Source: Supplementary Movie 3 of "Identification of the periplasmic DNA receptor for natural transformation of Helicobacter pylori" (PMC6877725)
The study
The authors ask what the protein ComH does when H. pylori takes up DNA from its surroundings, a process in which DNA must cross the outer membrane, the periplasm and the inner membrane. They compare mutants and shortened versions of ComH.

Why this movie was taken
It is one of three matching live movies (wild type, a comEC mutant, and this strain). Here the bacteria lack their own comH and instead express only the C-terminal part of ComH, with a FLAG tag (ΔcomH rdxA::comH-CTD-FLAG). Green is GFP expressed by the bacteria. Red is fluorescently labelled DNA: the methods say ATTO-550, 408 bp, although the movie legend says ATTO-488. Cells were given DNA for 7 min, washed, covered with soft agarose and imaged live by confocal microscopy at 37 °C; the methods state 3 h of imaging. There is a single panel of 13 frames. The frame interval is not stated, and no clock or scale bar is visible.

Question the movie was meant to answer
In bacteria with only this part of ComH, where is the labelled DNA relative to the GFP signal, and does its position or extent change with time?

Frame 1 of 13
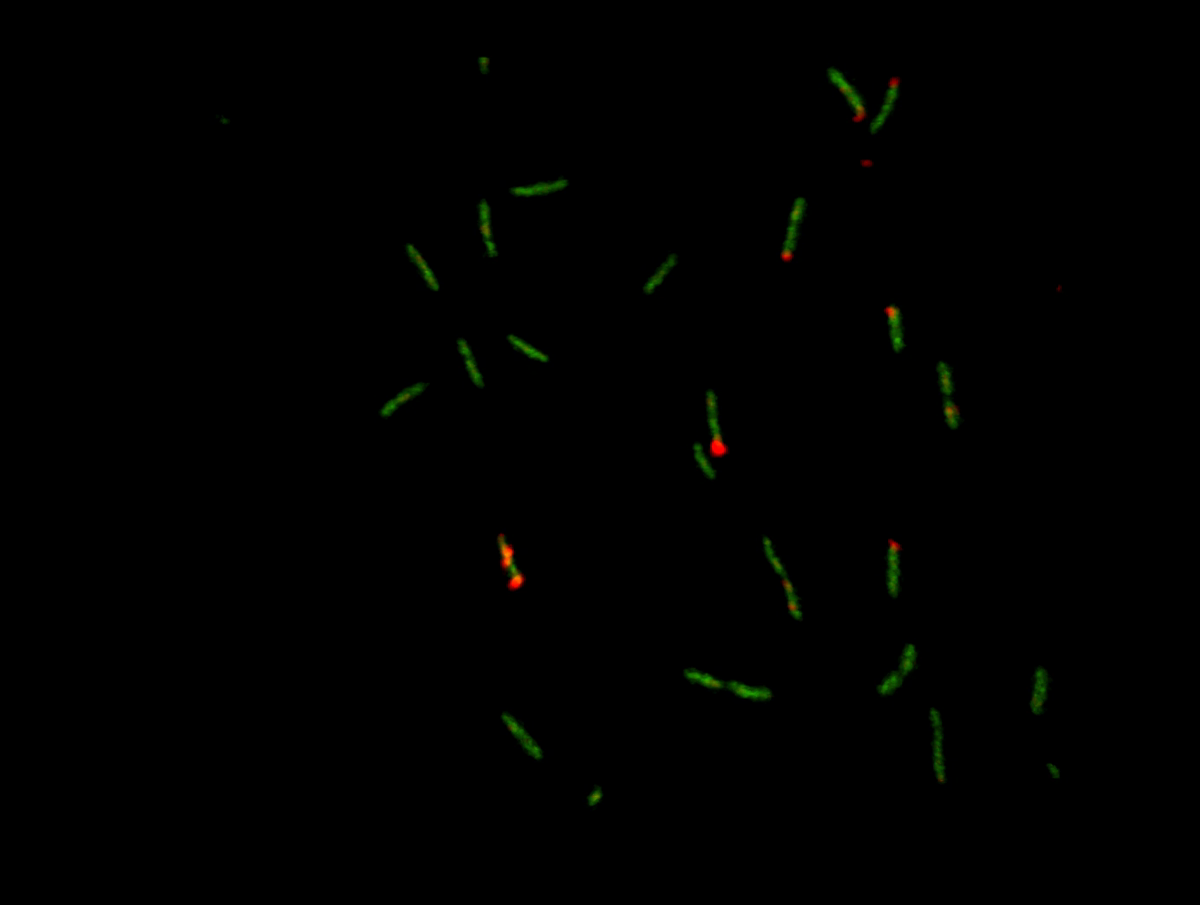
These *Helicobacter pylori* cells have been offered labelled double-stranded DNA, and some now hold it in compact foci, mostly at a pole. In this species, the ComB type IV secretion-like machinery is known to bring DNA across the outer membrane into the periplasm. ComEC then passes it, probably as a single strand, through the inner membrane for recombination. ComH acts in the uptake pathway; here only its C-terminal part is present, so the experiment asks how much of the route that fragment can support. GFP presumably fills the cytoplasm, so DNA that stays in foci at its margin would suggest arrest before the inner membrane, whereas spreading into it would suggest entry.

At this first time point, uptake is uneven. Several rods carry a bright focus at one end, at or just beyond the GFP edge, one cell has several large foci, and many have little or no DNA signal. Polar foci fit DNA held in the periplasm, but DNA stuck to the outer surface would look similar, since the periplasm is narrower than confocal resolution. Free DNA spots away from cells show that washing was incomplete. Constricted or end-to-end rods suggest that some cells are dividing or have just divided.

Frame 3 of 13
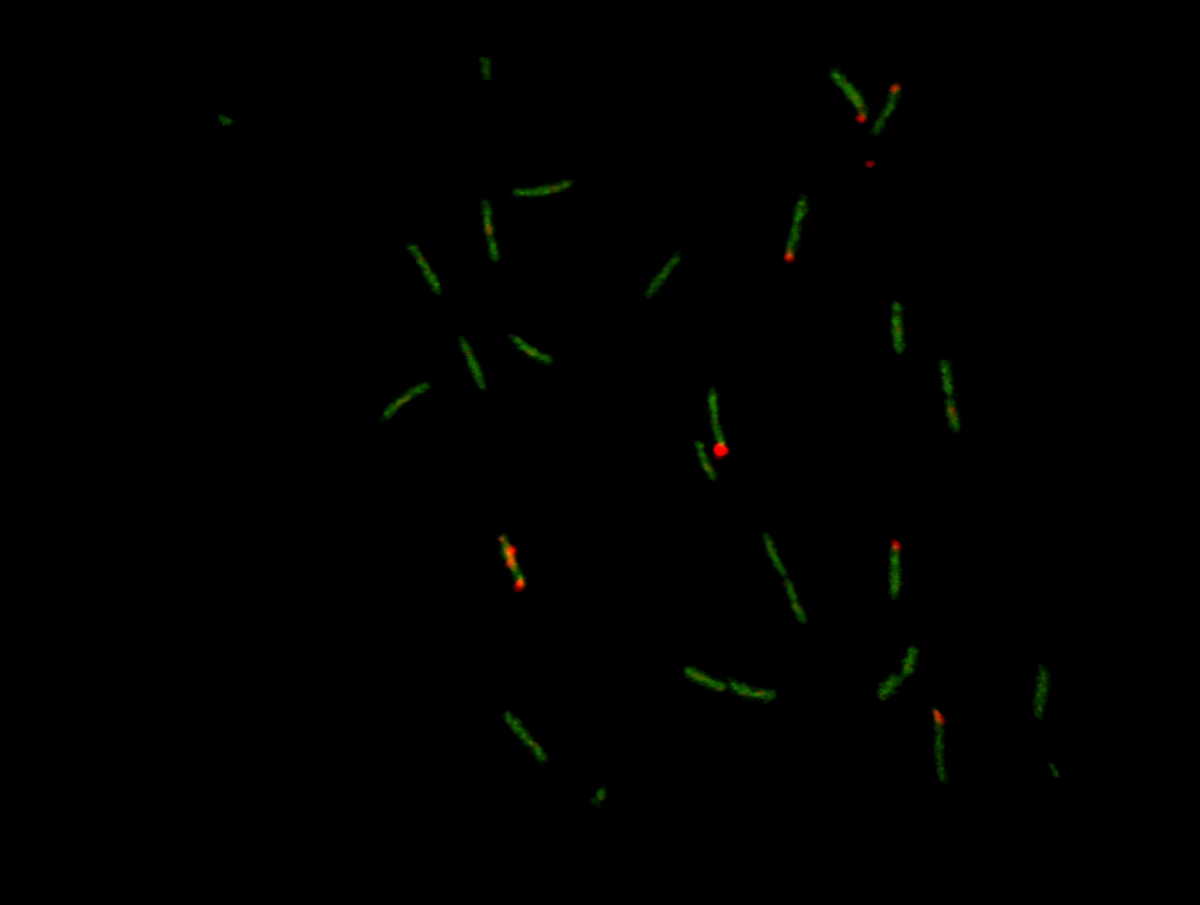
Most of the DNA taken up stays where it was, in compact polar foci at or just beyond the GFP edge, with no spread along the cell body. This persistence fits DNA held outside the cytoplasm, so the ComH fragment has not yet visibly supported entry. The amount is less steady than the position. Labelled DNA falls by about a quarter across the field, and in the cell with several large foci the end focus roughly halves while the two touching mid-cell foci run together into one patch. Since cell bodies gain no DNA signal, bleaching or release of loosely held DNA explains this loss better than import.

Two cells change abruptly by the second frame and then stay changed. One loses its bright polar focus without its cytoplasm gaining DNA signal, which argues against bulk transfer inward. Loss of surface-attached DNA or movement out of focus is more likely. Another, the slender rod beside the short bent pair, gains a focus near one pole, perhaps residual free DNA binding or DNA coming into focus. Some polar foci may therefore be external.

The long constricted cell pair has lengthened slightly, suggesting continued growth, while weaker GFP across cells probably reflects bleaching.

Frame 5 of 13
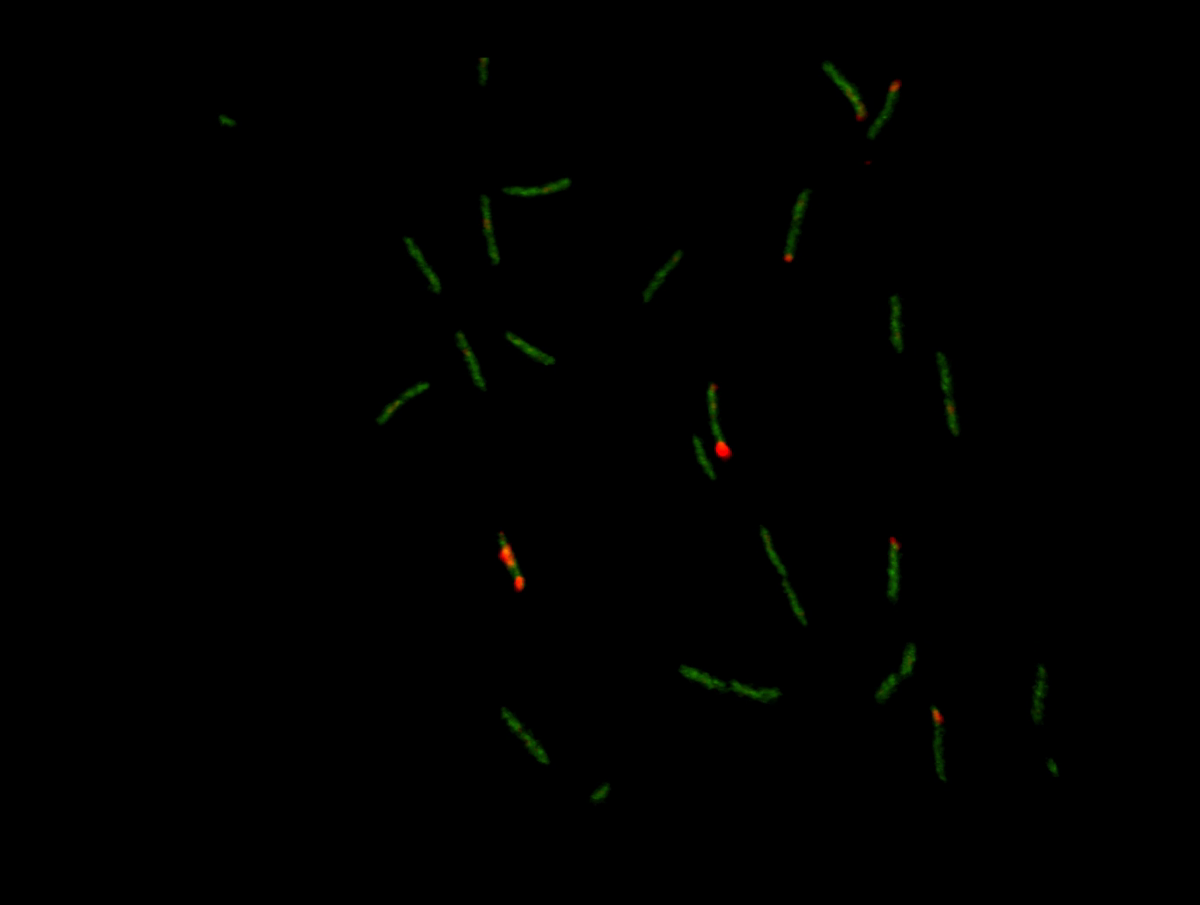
The bacteria keep growing while most of their DNA stays arrested at the poles. Several rods are now visibly longer, and the end-to-end pair near the bottom of the field has extended by about a tenth since the third frame, so the earlier hint of growth holds more widely. Lack of spread is therefore not simply because the cells are dead. Most foci stay near the tips as the rods elongate, as expected for DNA held near poles, which in many rod-shaped bacteria add little new wall.

The cell with the largest polar focus abruptly gains a weak one at its opposite pole, which persists, while the large focus does not shrink. This could be DNA moving through the periplasm, late binding or a focus shift. In the multi-focus cell, the mid-cell patch resolves into two foci and then closes into one broad patch again, suggesting limited movement or clumping. Faint specks along other cells flicker and are not evidence of entry. The free DNA spot dims sharply in place, at the same moment as the polar foci of the two cells next to it, so that part of the field probably slipped slightly out of focus; those cells did not suddenly import their DNA. Nothing yet shows the fragment supporting transfer into the cytoplasm.

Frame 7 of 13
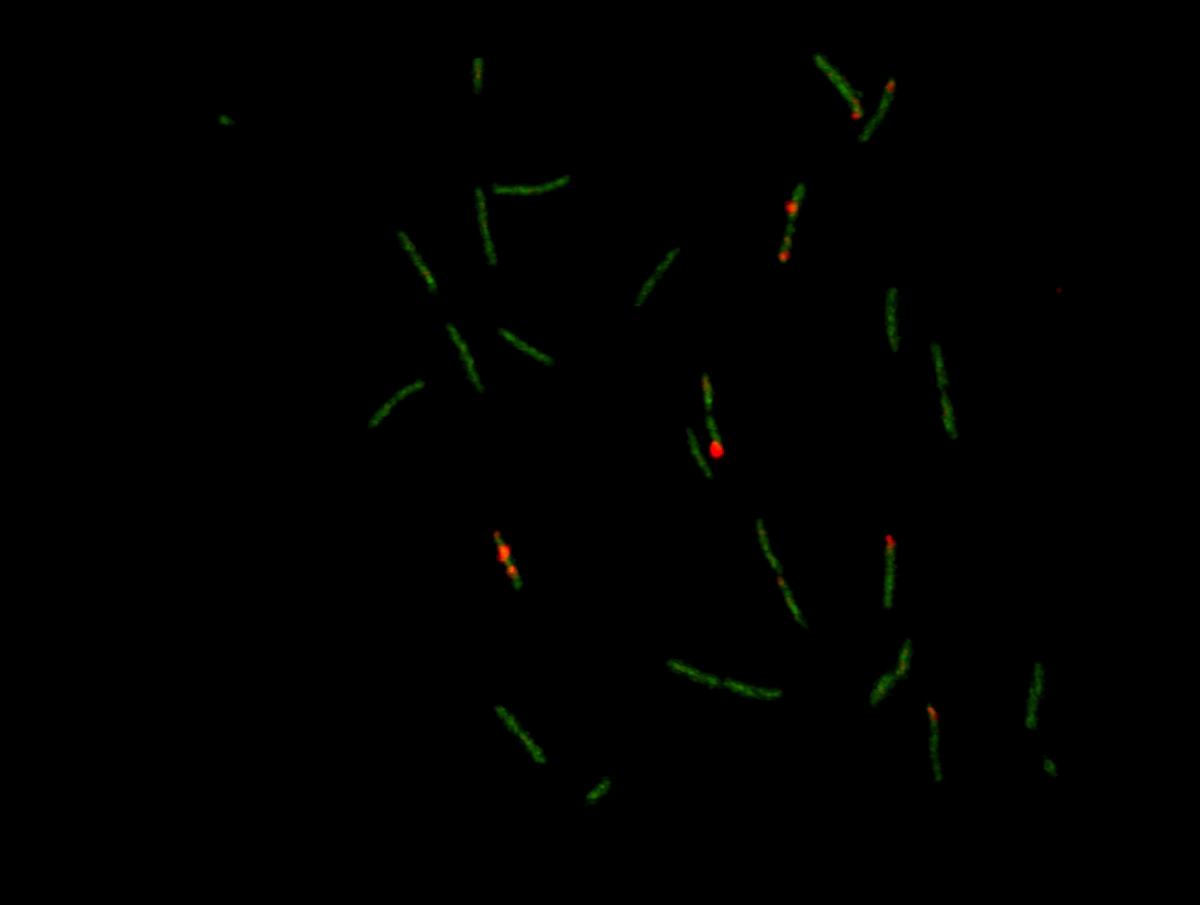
Growth has carried some cells into division while their DNA remains outside any visible cytoplasmic pool. In the cell with the largest polar focus, a GFP gap opens near mid-cell and persists, so the cytoplasm is constricting or already separated. The big focus stays on one half's outer pole, leaving the other half only a weak signal. If that DNA is periplasmic, division will share it very unequally. The paired rod at the right, constricted from the start, keeps its gap while both halves lengthen.

A rod with one polar focus abruptly gains a larger one near its opposite end, and it persists. The original does not shrink correspondingly, so transfer from it is unlikely; binding of leftover DNA or movement into focus is more likely. The new focus first bulges from one flank and then lies toward the other, as DNA on the envelope could. In the multi-focus cell, the end focus moves toward mid-cell by about a sixth of the cell's length, leaving GFP beyond it, although the cell itself hardly changes length. DNA there is probably mobile in the periplasm or on the surface, but overlap with GFP alone does not prove entry. Elsewhere, polar foci persist without spreading.

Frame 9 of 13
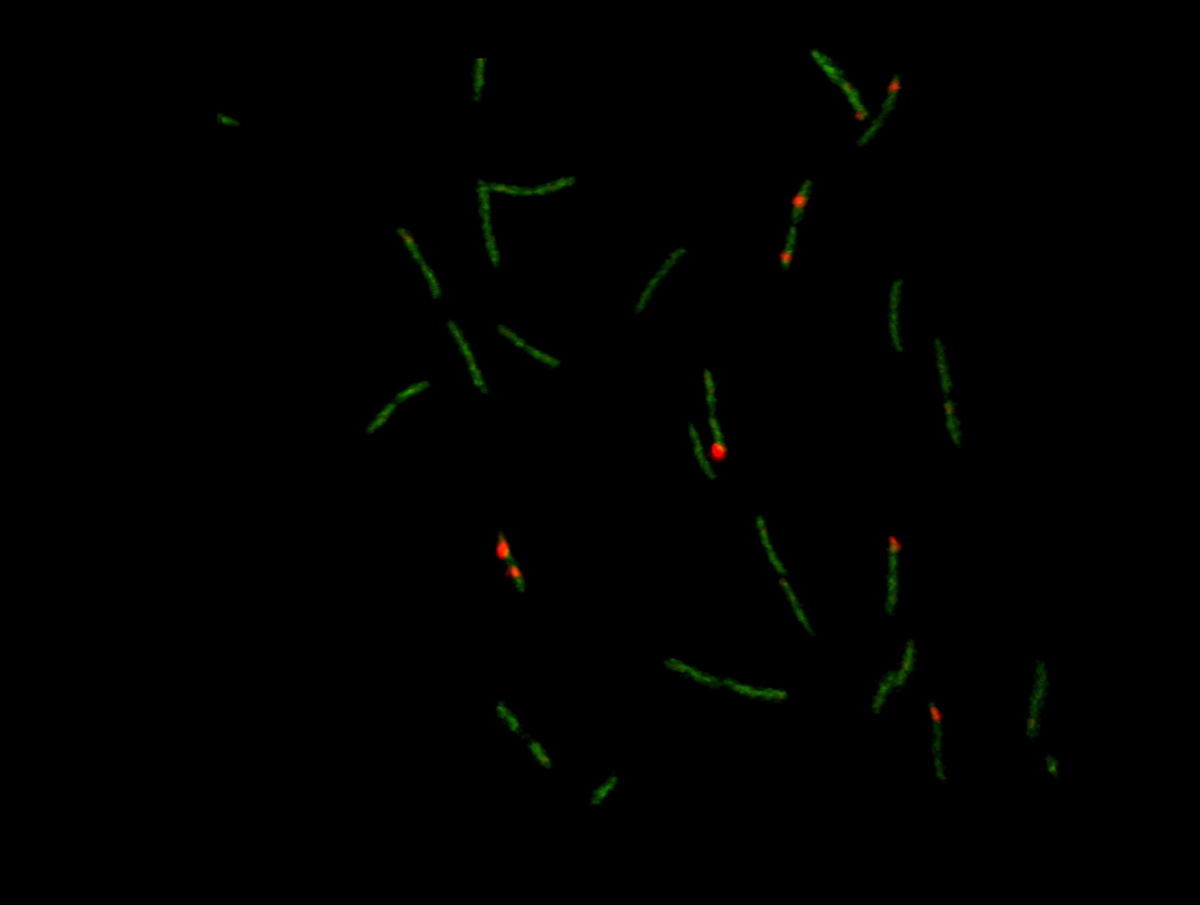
Growth now carries more cells into division, and in one of them the arrested DNA is split between the two halves. The rod that recently gained a second large focus develops a mid-cell GFP gap by this frame, leaving one focus in each half. Both foci stay compact, but the cell has grown past its original polar focus, which now has cytoplasm beyond it; one of the two neighbouring rods near the top has also extended beyond its focus. DNA is therefore not simply carried at the tip, nor visibly spread through the cytoplasm. Two rods with little DNA signal, the curved one at the left and one below the multi-focus cell, also open GFP gaps, so the division needs no DNA load.

In the multi-focus cell, the small tip focus fades to a trace, while the two large foci move farther apart and the one nearest the tip brightens for now. The tip DNA may have joined it, detached or left focus; none of these shows entry.

In the cell with the largest focus, the GFP gap becomes less distinct, so its cytoplasm may be constricted but not yet separated. Its weak opposite-pole signal has also weakened.

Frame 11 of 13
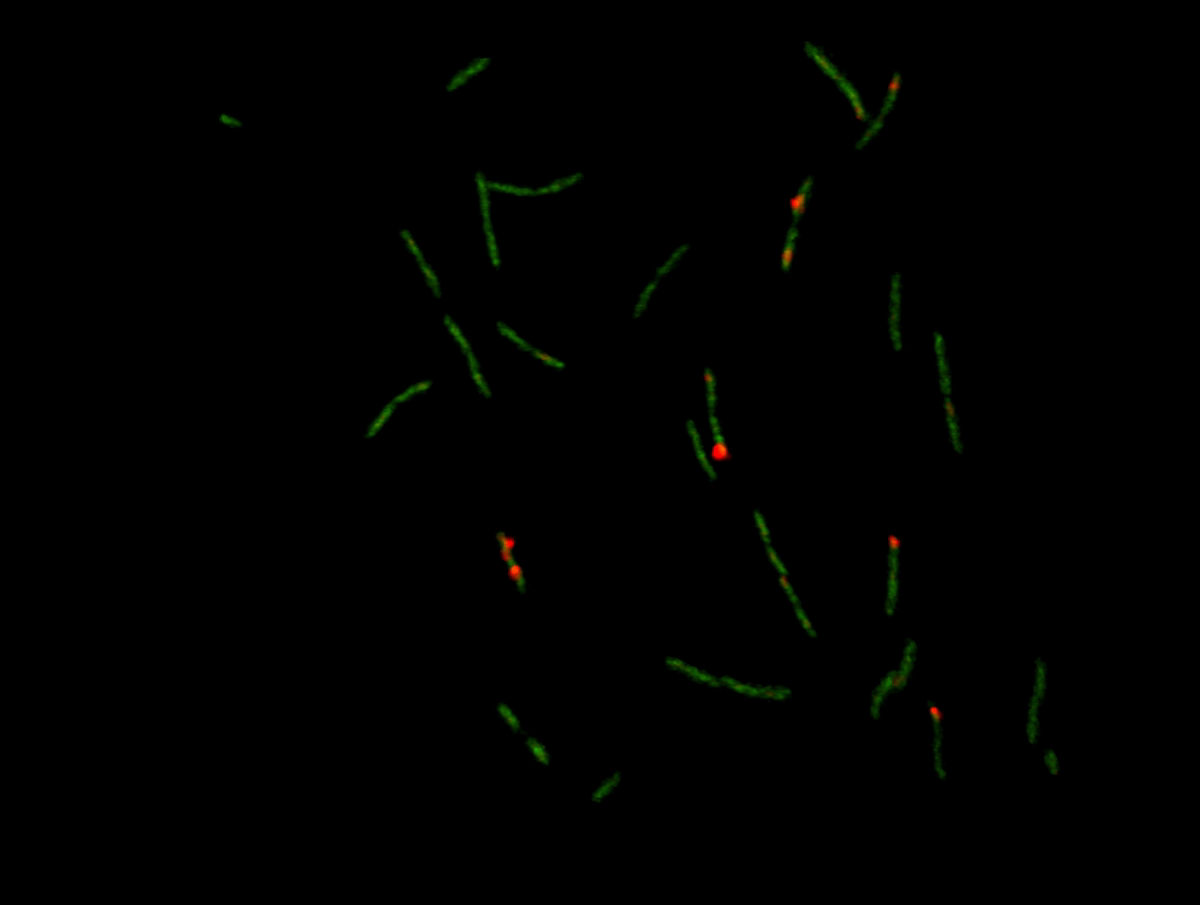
The DNA is still held in discrete deposits, but those deposits are not rigid. In the multi-focus cell, the larger patch is compact at first, then resolves by this frame into two touching lobes, one bulging beyond the GFP edge. A bulge outside the cytoplasm fits DNA in the periplasm or on the surface, probably clustered molecules shifting along the envelope. The dividing cell still has one focus per half, and the two stay the same distance apart although the cell lengthens; new length appears outside them. Foci fixed to a sidewall that grows throughout should move apart, so this DNA probably slides along the envelope or is stuck to something outside the cell. One rod's polar focus near the top dims and partly recovers, which looks like a focus change and is no sign of import.

Growth continues: the DNA-poor curved rod near the centre newly shows a mid-cell GFP gap, probably constriction, while the left curved rod's gap is shallower but not closed. In the rod below the multi-focus cell, the two GFP bodies are clearly parted, shorter and brighter, so their cytoplasm may be condensing under stress. A rod at the top edge swings abruptly to a new angle, so not every cell is firmly pinned. The largest-focus cell's weak opposite-pole signal is distinct again.

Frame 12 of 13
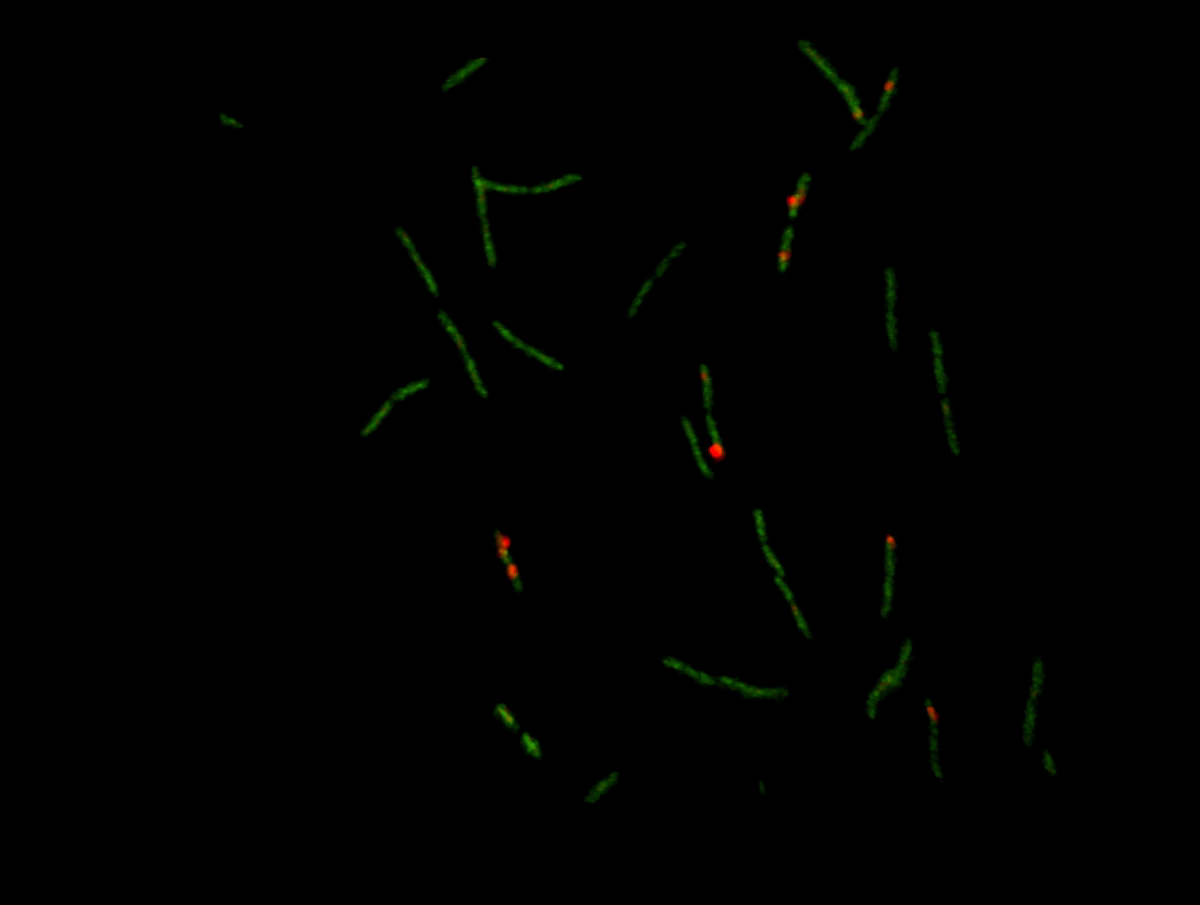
Division advances while the DNA stays in compact deposits. In the rod with one focus per half, the GFP gap deepens to almost nothing, so its cytoplasm is probably split or nearly so, with DNA in each half. The upper deposit reaches across the cell's width, while the lower one changes from lying along the cell to lying across it, with GFP beyond it at the pole. DNA shifting around the envelope would look like this, but so would a small rotation or focus change, and overlap with GFP in such a thin cell does not prove entry.

The long central pair shows what comes after: its two halves no longer lie end to end but have slipped sideways, one tip beside the other, so the daughters are probably parting or held only by a flexible link. Each half already has a paler zone near its own middle, probably the next constriction.

Several deposits dim together in this frame, which points to a change of focus; cell bodies do not gain DNA signal. The largest polar focus and its weak opposite-pole partner persist, and that cell keeps its mid-cell gap. The multi-focus cell keeps its separate deposits. Faint specks vanish from some rods and appear in others, so they still do not show a growing cytoplasmic pool. The left curved rod's gap has deepened.

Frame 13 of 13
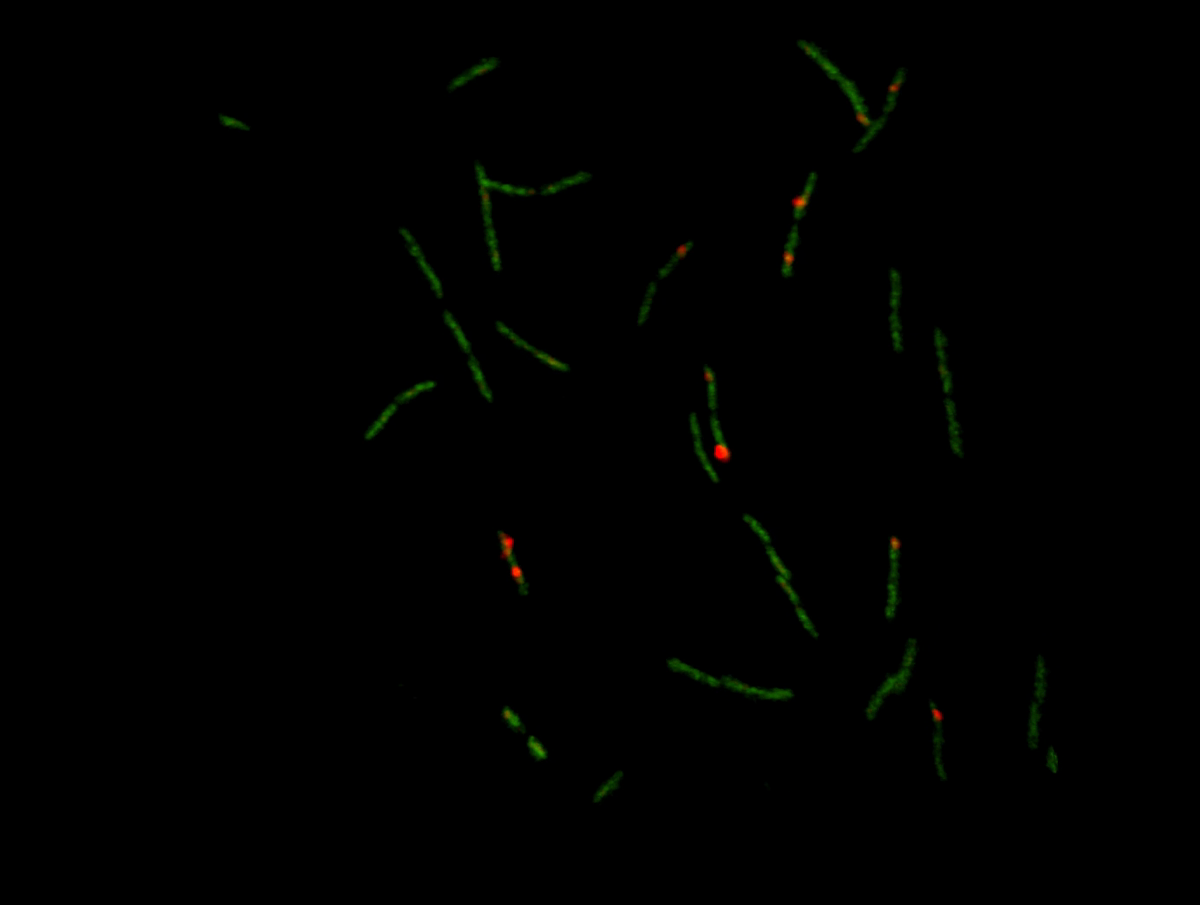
The cells end the movie still growing and dividing, with their DNA in the same kind of compact deposits. The largest polar focus, its weak opposite-pole partner, the multi-focus cell's deposits and one focus per half of the dividing rod all persist, none giving way to DNA signal along the cell body, which is no stronger across the field than at the start. This fits arrest in the periplasm, so the C-terminal ComH fragment probably supports holding DNA there without visible delivery inward. Surface binding, and entry of too little DNA to see, remain possible.

Division spreads to more DNA-poor cells: in the group at the upper left, two rods newly show clear mid-cell GFP gaps, one with a weak DNA spot beside the gap. The dividing rod keeps its deep gap, and GFP now extends well past its lower focus.

The DNA-poor curved rod near the centre abruptly shows a focus near one outer end. Late binding or movement into focus is likelier than uptake, since free DNA was mostly washed away, and one frame cannot show whether it lasts. Its mid-cell gap widens and the halves now meet at an angle, supporting real division.

